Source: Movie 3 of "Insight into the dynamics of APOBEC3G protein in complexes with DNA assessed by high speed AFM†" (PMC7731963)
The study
The authors use time-lapse high-speed atomic force microscopy (AFM) to film single complexes of purified APOBEC3G (A3G), an antiviral cytidine deaminase that binds single-stranded DNA (ssDNA), with different DNA substrates. A3G has two domains, N-terminal and C-terminal; AFM cannot tell which is which.

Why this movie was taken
It uses the "gap" substrate, 69 nt of ssDNA flanked by two double-stranded arms of 441 and 235 bp. The arms are the long strands in the image; A3G is expected at the ssDNA between them. No cells and no fluorescence: the orange scale is taken to show height, brighter being taller. The complex lies on APS-treated mica and is imaged without drying. Single panel, 224 frames, stated rate 398 ms per frame (about 89 s if all frames are consecutive), no printed clock. Scale bar 50 nm.

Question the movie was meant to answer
How do the shape of A3G and the position of its domains relative to the DNA behave over time, if they change at all?

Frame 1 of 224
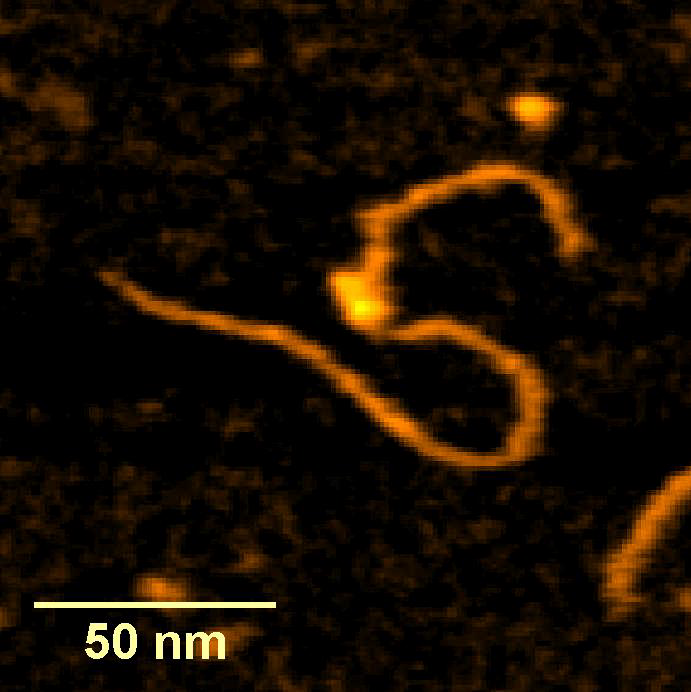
This is a single-molecule system: one A3G held on a DNA with a single-stranded gap. In infected cells, A3G is known to bind the exposed HIV minus-strand cDNA during reverse transcription, convert cytosines to uracils and obstruct polymerase. Its catalytic C-terminal domain and its N-terminal domain, which contributes strongly to nucleic acid binding, are joined by a short linker, and their mobility may help the enzyme search along ssDNA. The duplex arms bind A3G poorly and mark where the 69-nt gap lies. The movie asks whether the domains stay fixed or shift relative to each other and the DNA; it does not report deamination.

At the start A3G is already bound at the gap. The tall particle sits between a short arm of about 70 nm and a long, hairpin-curved arm of about 150 nm, close to the 80 and 150 nm expected for 235 and 441 bp. The protein is elongated and uneven: a taller lobe lies near the long-arm junction, and a lower one extends beside the short arm, away from its axis. These are probably the two domains, though condensed ssDNA, or a second A3G, could contribute. No ssDNA is resolved separately, so it is probably compacted under or around the protein.

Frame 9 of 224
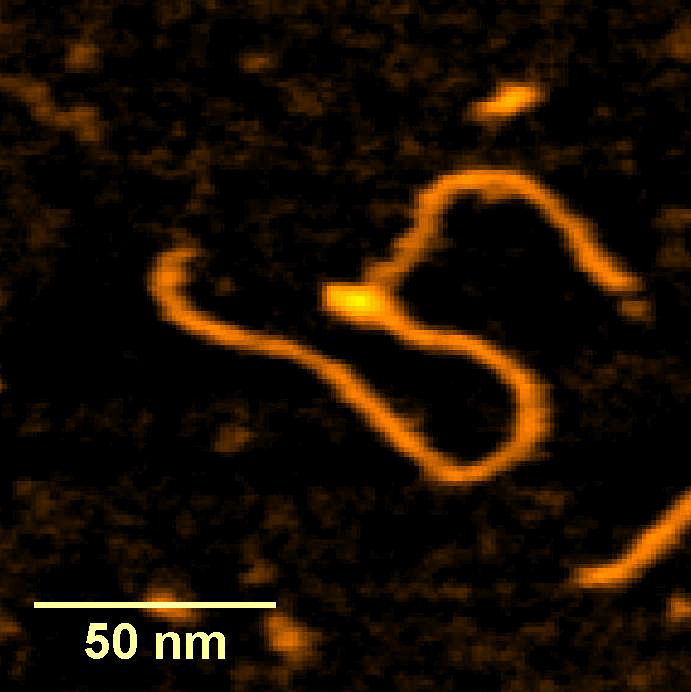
A3G stays bound at the gap while its shape fluctuates, which suggests its two domains can shift relative to each other without the protein letting go of the DNA. Within the first second the two lobes part into distinct globules about 7 nm apart, the taller beside the long-arm junction. They then merge into a compact mass, stretch out again, and end as one oblong body pointing away from the junction. The brief separation strengthens the two-domain reading, with a flexible linker probably allowing the motion, although two A3G molecules remain possible. Because the shape goes back and forth, and each image is scanned line by line, a single compact frame does not prove a stable closed state.

The DNA contact changes at the same time. As the lobes part, the long arm's inner end tapers to a neck well below duplex height beside A3G, and 0.4 s later it meets the protein at nearly full height. A little ssDNA may have been exposed there, or the duplex end may have lifted. The arms flex as well: the short arm's free end swings in and out, and the long arm's end curls. Thermal motion on the mica could explain this without any enzymatic activity.

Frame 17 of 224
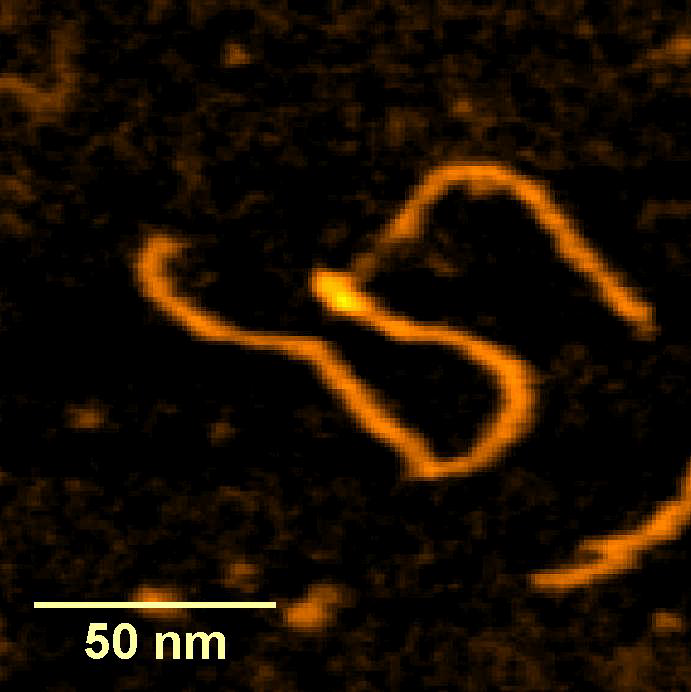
A3G now settles into a more persistent shape: for most of these three seconds it is one elongated body, with its taller part at the DNA junction and a lower tip projecting beyond it. The lobes part once more, about 0.8 s in and about 7 nm apart, then close up. If these are the two domains, they probably remain close together, one anchored near the junction, though AFM cannot say which. Early in the interval the whole body tilts by roughly 15-20 degrees, lining up more with the start of the long arm, and then largely holds that angle. That suggests it pivots with its DNA contact more than it opens.

The short arm's inner end turns thin and low next to A3G over the last second or so and is lowest in the latest frame. It recurs over several scans, so it is more than a single-frame scanning effect. It could be a stretch of ssDNA drawn out from the protein, or the end of the duplex lifting off the mica. The long arm's free end briefly straightens and curls again, consistent with thermal bending of loosely held duplex, while A3G keeps its grip.

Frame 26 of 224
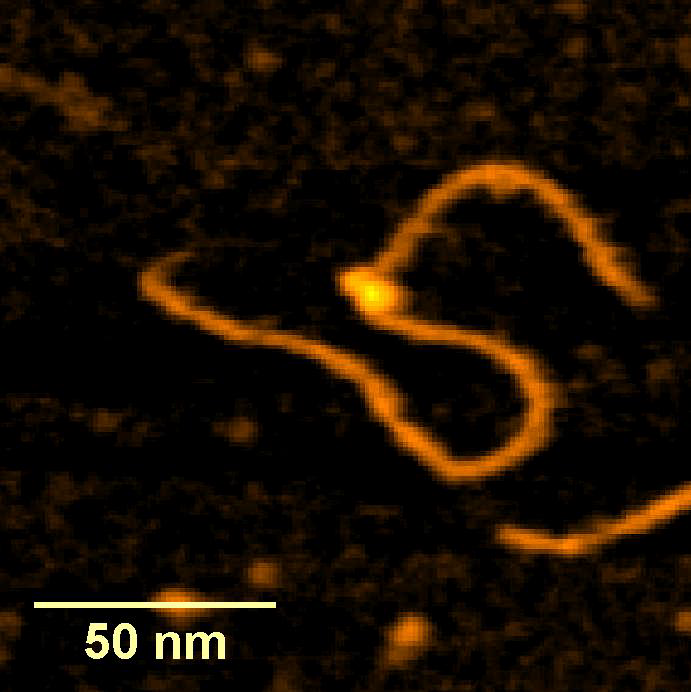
A3G keeps its hold on the gap for another 3.6 seconds or so while its body rocks and alternates between shapes, so the elongated form was not a settled state. It swings almost level, draws into a compact mass, then extends again, ending with a taller part at the arm junction and a smaller one projecting away from both arms. The lobes part briefly about 1.6 s in and again near 2.8 s, some 7 nm apart, and close up each time. If these are the two domains, the taller one probably stays near the DNA contact while the other moves around it; rolling of the whole protein on the mica would look similar.

The thin inner end of the short arm recovers more slowly than A3G changes shape. It fills in partly at first, thins again after about 1.2 s, and is back near full height by about 2.5 s. That reversibility, over several frames, fits ssDNA paid out and gathered back, or a duplex end that lifts and settles repeatedly. The arm ends keep bending, as does the end of a neighbouring DNA with no visible protein, which supports thermal motion as the cause.

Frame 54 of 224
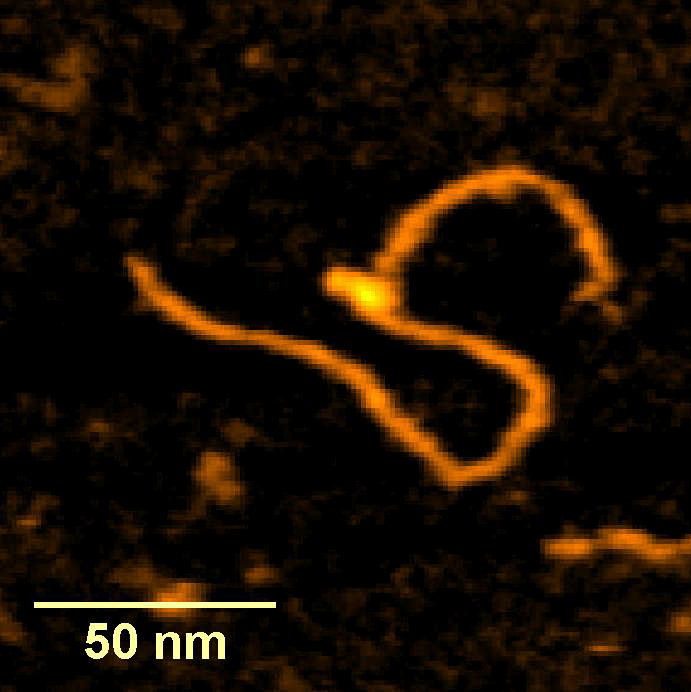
A3G remains on the gap for about 11 more seconds while its body keeps cycling through shapes, so its contact with the DNA outlasts any one arrangement of the lobes. The protein draws into a broad, compact, more upright mass, swings out level, then tilts back into an elongated body about 15 nm long, close to where it began. It ends with the taller lobe at the arm junction and a lower one projecting away from both arms. In the compact phase the highest point shifts away from the junction, so the taller lobe is less firmly fixed there than I suggested. If these are the two domains, they probably shift around each other, though tilting of the whole protein could also move the peak.

Both arms still meet at A3G, with no clear sign that it moves onto the duplex. Their free ends swing widely, while the hairpin bend largely holds, probably pinned by the mica. A3G's changes therefore probably reflect local thermal motion rather than drift of the whole complex.

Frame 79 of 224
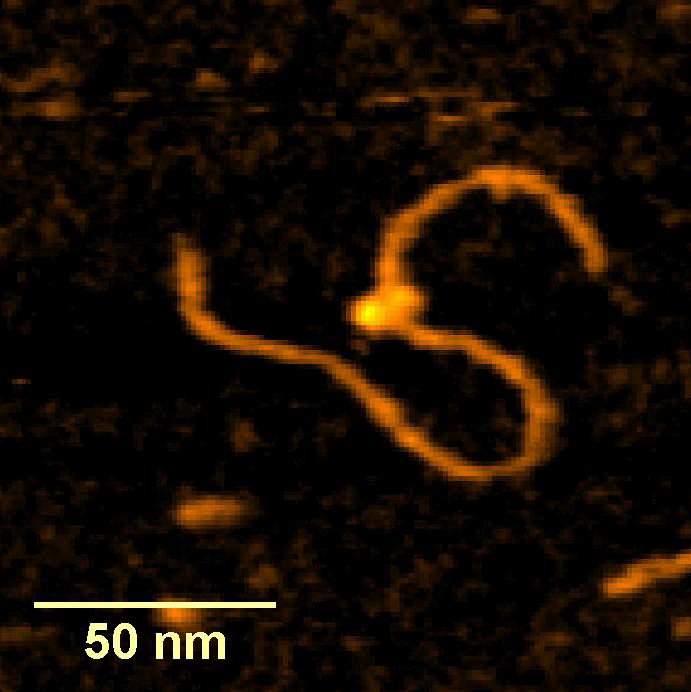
A3G keeps its grip on the gap for about 10 more seconds but reverses its layout abruptly. For the first 3.6 seconds the taller lobe sits at the arm junction and the lower one projects away from both arms. Then, within a single frame, the projecting lobe is gone and the body lies across its former direction, its axis turned by about 60 degrees. A3G stays compact and broad in this new orientation for several seconds, with its highest point now on the outer side. Two lobes about 7 nm apart can be told apart after about 8.4 s and again at the end: the taller faces outward and the lower lies in the angle between the arms. Because the orientation lasts for many frames, the switch is not a scan-line artefact, and it further weakens the idea that the taller lobe stays at the junction.

If the lobes are the two domains, one may have swung past the other, or the whole protein may have rolled over within 0.4 s; their identities cannot be followed through the jump. The short arm's inner end bends more steeply into A3G afterwards, so the protein-ssDNA contact probably rearranged too, although thermal bending of the duplex could do the same. Neither lobe visibly leaves the complex.

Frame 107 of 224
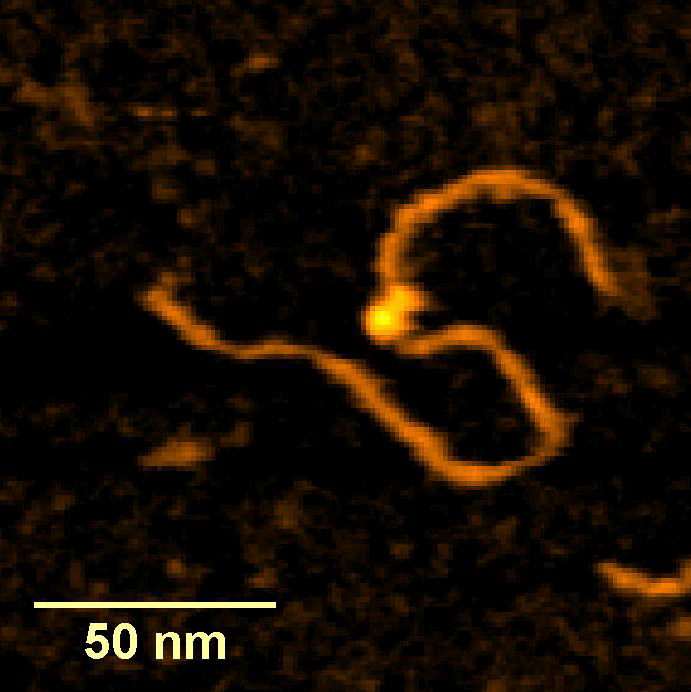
A3G stays on the gap for about 11 more seconds and mostly keeps its reversed layout, rocking as a two-lobed body. Its long axis goes from nearly level to upright, back towards level, through a compact mass, and upright again, ending oblique with the lobes about 6 nm apart. When upright, the taller lobe sits by the start of the long arm and the lower one by the short arm's inner end. If these are the two domains, they probably share the compacted ssDNA between the arms and pivot on it, although turning of the whole protein fits equally well.

During the first three seconds a short, low thread comes and goes on A3G's outer side, twice seeming to reach the hairpin's outer limb. It is lower than duplex, so it may be a loop of ssDNA not covered by protein, or a flexible part of A3G. Later the long arm's inner end dips and meets A3G through a lower, narrow stretch about 7 s and 10 s in and again in the latest frame. It refills in between, so this is a recurring change in the contact and not progressive release. The hairpin also becomes more angular, so it is less firmly pinned than I suggested. A neighbouring DNA end swings over too, which again points to thermal motion.

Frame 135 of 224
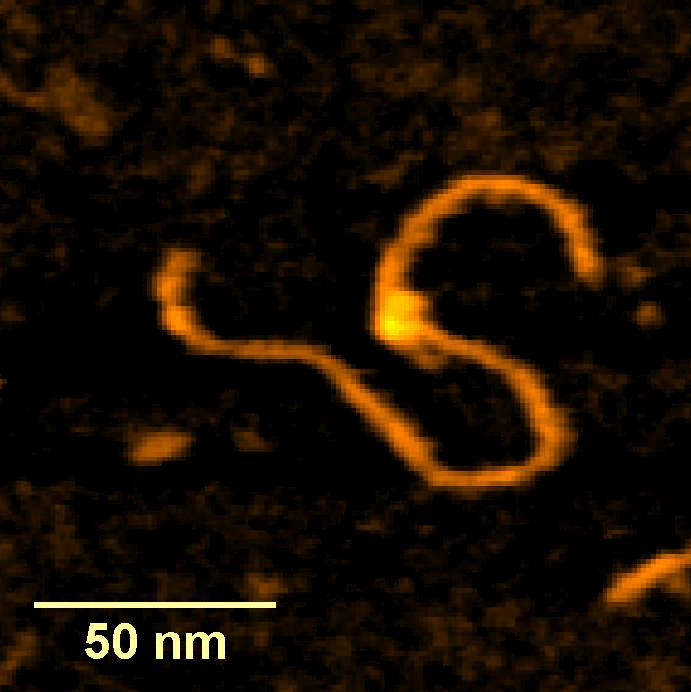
A3G stays on the gap for about 11 more seconds but draws in its lobes, spending much of this interval as a compact, broad body. It is still oblique and two-lobed for the first 2.4 s or so, then becomes broad as its DNA contact changes. It stretches into an oblique oval about nine seconds in, then compacts again. The highest point keeps to the outer side, near the long arm's start, so the layout does not visibly reverse again. If the lobes are the two domains, they probably sit closer together, though tilting could hide one.

The DNA contact changes more clearly. The long arm's inner end passes low beneath A3G for the first two seconds, apart from one frame in which it lies straight and full. At about 2.8 s its kink relaxes within one frame, and it then meets the protein's side at nearly full height, largely staying there. The low gap was therefore temporary, not release. From the same moment a faint, low bulge recurs beside this junction, disappearing at times. It may be ssDNA not gathered under A3G, or a low part of the protein; thermal motion probably drives the rearrangement.

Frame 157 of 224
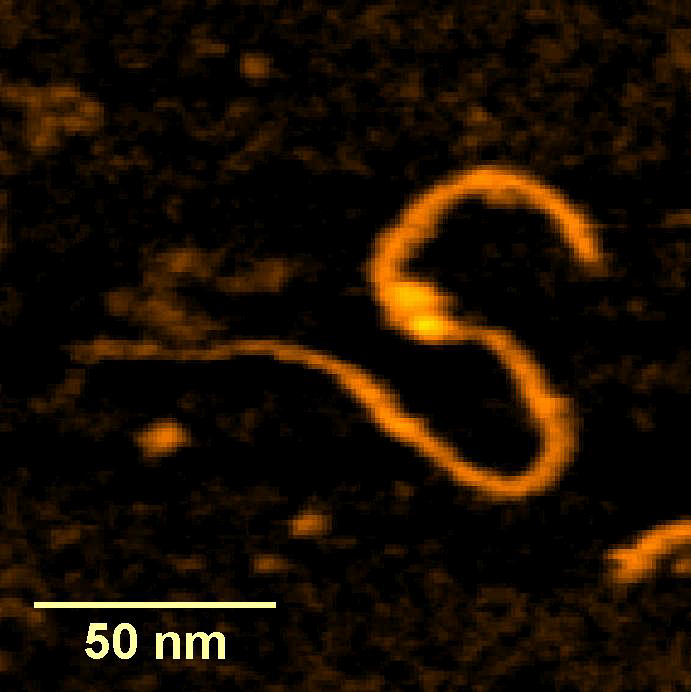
A3G opens from its compact form into two lobes again and settles between the arms, still holding the gap. For about 4.4 seconds it stays mostly compact, with a brief stretch in which the lobes diverge, while the low bulge beside the long-arm junction grows into a short, low branch. Then, within one frame, the branch disappears and the protein lies along the gap as two lobes 7-9 nm apart, the taller at the long arm's start and the lower by the short arm's inner end. This order persists to the end. The return of two lobes suggests that the compact phase was reversible domain closing, or tilting that hid one lobe. If the branch was ssDNA, A3G has probably gathered it in or aligned it between the duplex ends; a low part of the protein swinging into line fits too. The long arm leaves A3G through a low neck in several later frames, so the contact there stays changeable.

At nearly the same time the long arm's free end uncurls and stays extended but faint. A thin, winding strand, lower than duplex, appears beside it and remains. It does not join the gap, and is probably ssDNA or another flexible polymer that has settled on the mica, though its identity cannot be read from height alone.

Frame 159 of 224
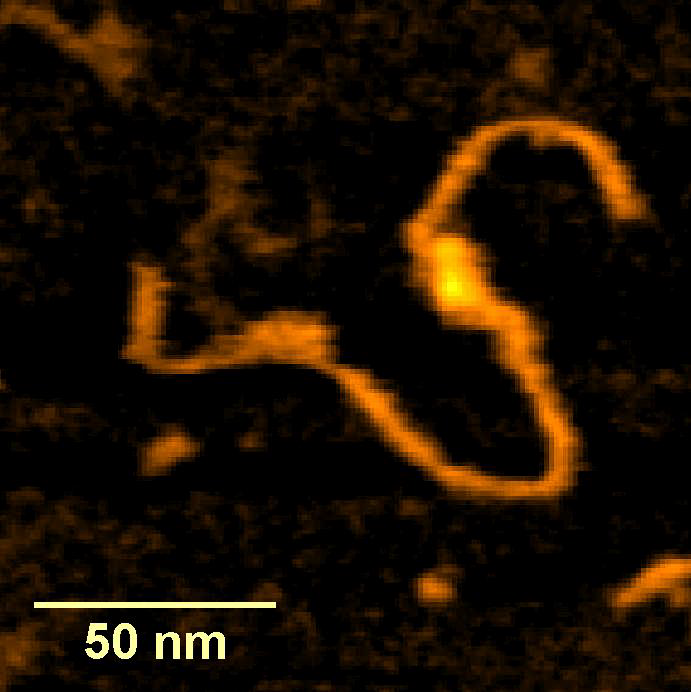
A3G keeps its two-lobed layout and its hold on the gap, and most of the apparent swing in the latest frame probably comes from the scan and not from the complex. Within 0.4 s the protein shifts by about 9 nm and the short arm by about 11 nm. A patch of surface material and the long arm's free end, which lie across the same scan lines, shift much the same way, while the hairpin bend and a particle near it hardly move. A displacement shared by everything on a scan line is what drift during one scan produces; a free pivot of A3G and its arm would not carry the surface patch along.

The changes at the gap have to be read with the same caution. The long arm's inner end looks straighter and the short arm meets A3G at a sharp kink, and the lobes, about 5 nm apart in the frame before, appear about 7 nm apart on a steeper axis. Stretching of the image along the slow scan direction would do all of this, so no domain movement can be claimed here. The taller lobe is still by the long arm. A broad, low patch appears along the long arm in this one frame, perhaps duplex moving between scan lines or passing material.

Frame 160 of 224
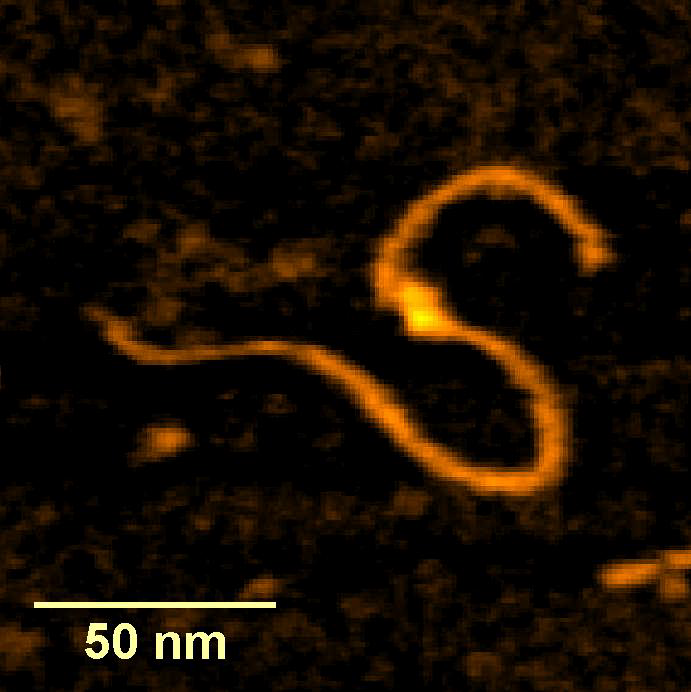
A3G is back where it lay two frames ago with its DNA, still holding the gap, so the displacement reversed within one frame. The return is graded: the short arm moves about 12 nm, A3G about 9-10 nm and the hairpin only about 2 nm. That gradient along the scan, and the return to nearly the starting position, support drift during the previous scan and argue against a swing of the complex.

The bends at the gap return as well. The short arm curves into A3G instead of kinking, and the long arm leaves it in a smooth arc at nearly full height. The lobes are about 5 nm apart, as they were before the distorted scan, with the taller still by the long arm. Their apparent closing from 7 nm is therefore no evidence that the domains moved.

The long arm's free end uncurls and its broad patch vanishes, which fits loosely held duplex caught moving or material passing by. The thin winding strand near that end is still there.

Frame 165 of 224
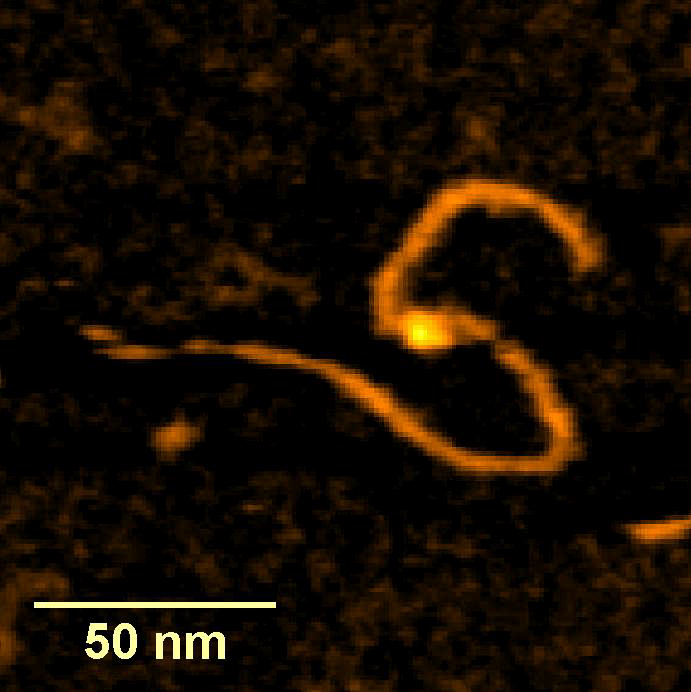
A3G keeps hold of the gap but rearranges its contact with both arms. For about 0.8 s it stays an oblique, elongated body in line with the DNA, the taller part still by the long arm. Within one further frame it draws into a rounder mass bulging toward the hairpin's interior, and this form persists in the next two frames. The tall peak now lies beside the short arm's inner end, which meets it at a sharp corner, while a lower shoulder extends toward the long arm. If lobes seen earlier are domains, the lower one has probably swung around or folded under the taller, though the protein may simply have rolled on flexible ssDNA.

In the latest frame the shoulder is a thin stub, nearly cut off from the long arm by a notch about 15 nm from the peak. The same place was already thin when the rounded form first appeared and filled in between, so the connection fluctuates. It could be ssDNA drawn from beneath A3G, part of the protein, or duplex that shifted between scan lines; nothing here shows release.

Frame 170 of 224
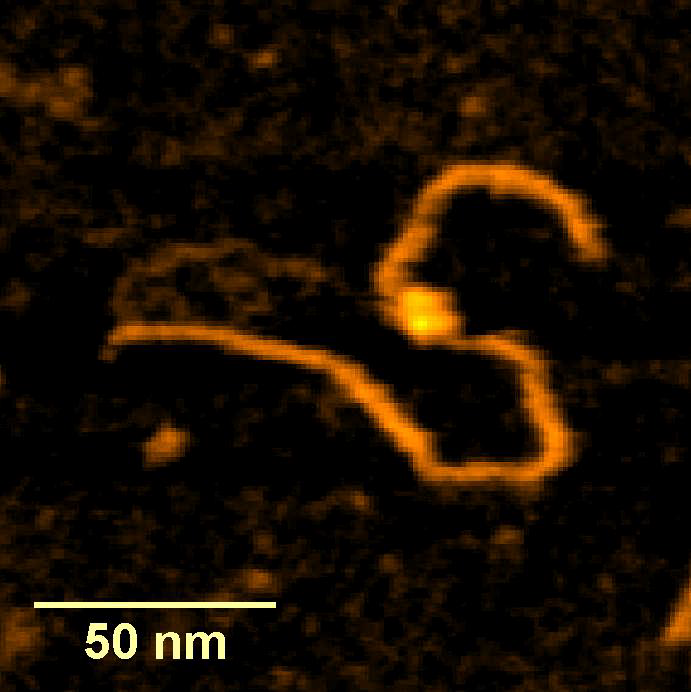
A3G starts to unfold from its rounded form but does not yet settle back into two clear lobes. The notch beside the long arm closes within one frame, which argues against release. The protein is still a broad, round mass at 0.8 s. Over the next two frames it stretches obliquely between the arms, with its tall peak at the long arm's start and a lower part toward the short arm, and by the end it has drawn in again with the same order. If the lobes are the two domains, they probably opened partly and closed again, though the whole protein rolling back fits as well.

The DNA contact shifts in the same step: the short arm's sharp corner relaxes, and the long arm now leaves A3G's outer end through a thin, low neck, about 10 nm long in the latest frame. The neck persists over three frames, so it may include ssDNA paid out from A3G, although duplex that is tilted or moving remains possible.

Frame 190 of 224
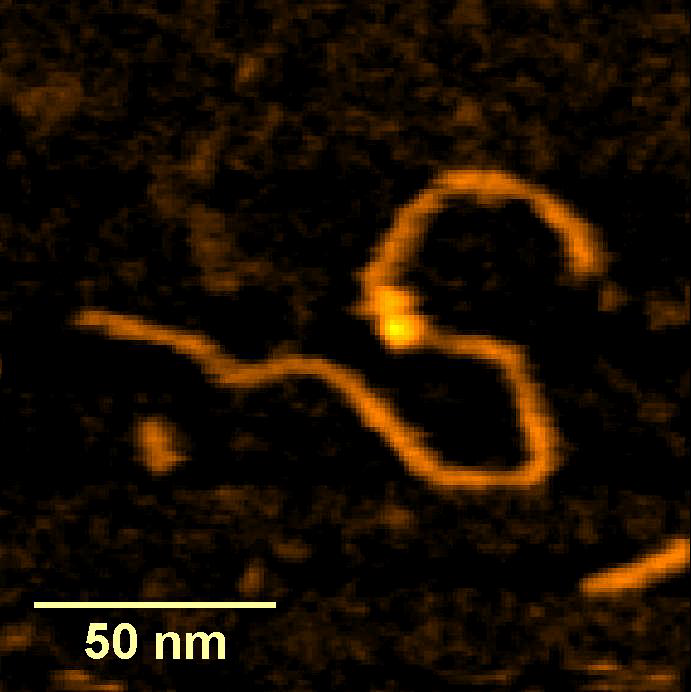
A3G opens out along the gap and then holds its two-lobed form for several seconds, still gripping the DNA. For the first 1.6 s it is compact, with a low neck to the long arm and, toward the end of that phase, a small low spur on the side facing the short arm's curve. At 2 s it opens within one frame into two lobes about 7 nm apart, the taller by the long arm and the lower by the short arm. This in-line body is strikingly steady: its axis stays within about 3 degrees until about 7.2 s. Then it turns more upright by some 25 degrees, with the lobes still about 6 nm apart. If they are the two domains, the pair has probably found a preferred seat on the ssDNA or on the mica, and pivots more than it closes in this last step, though rolling of the whole protein remains possible.

The low neck to the long arm mostly fills in while the lobes lie in line, but it thins again around 5 s without any turn of A3G, and once more at the end when A3G is upright. The neck therefore comes and goes in more than one orientation, which argues against progressive release and fits a small local motion of ssDNA or of the duplex end. The short arm's free end appears split once, and the long arm gains a bend, consistent with thermal motion of loosely held duplex.

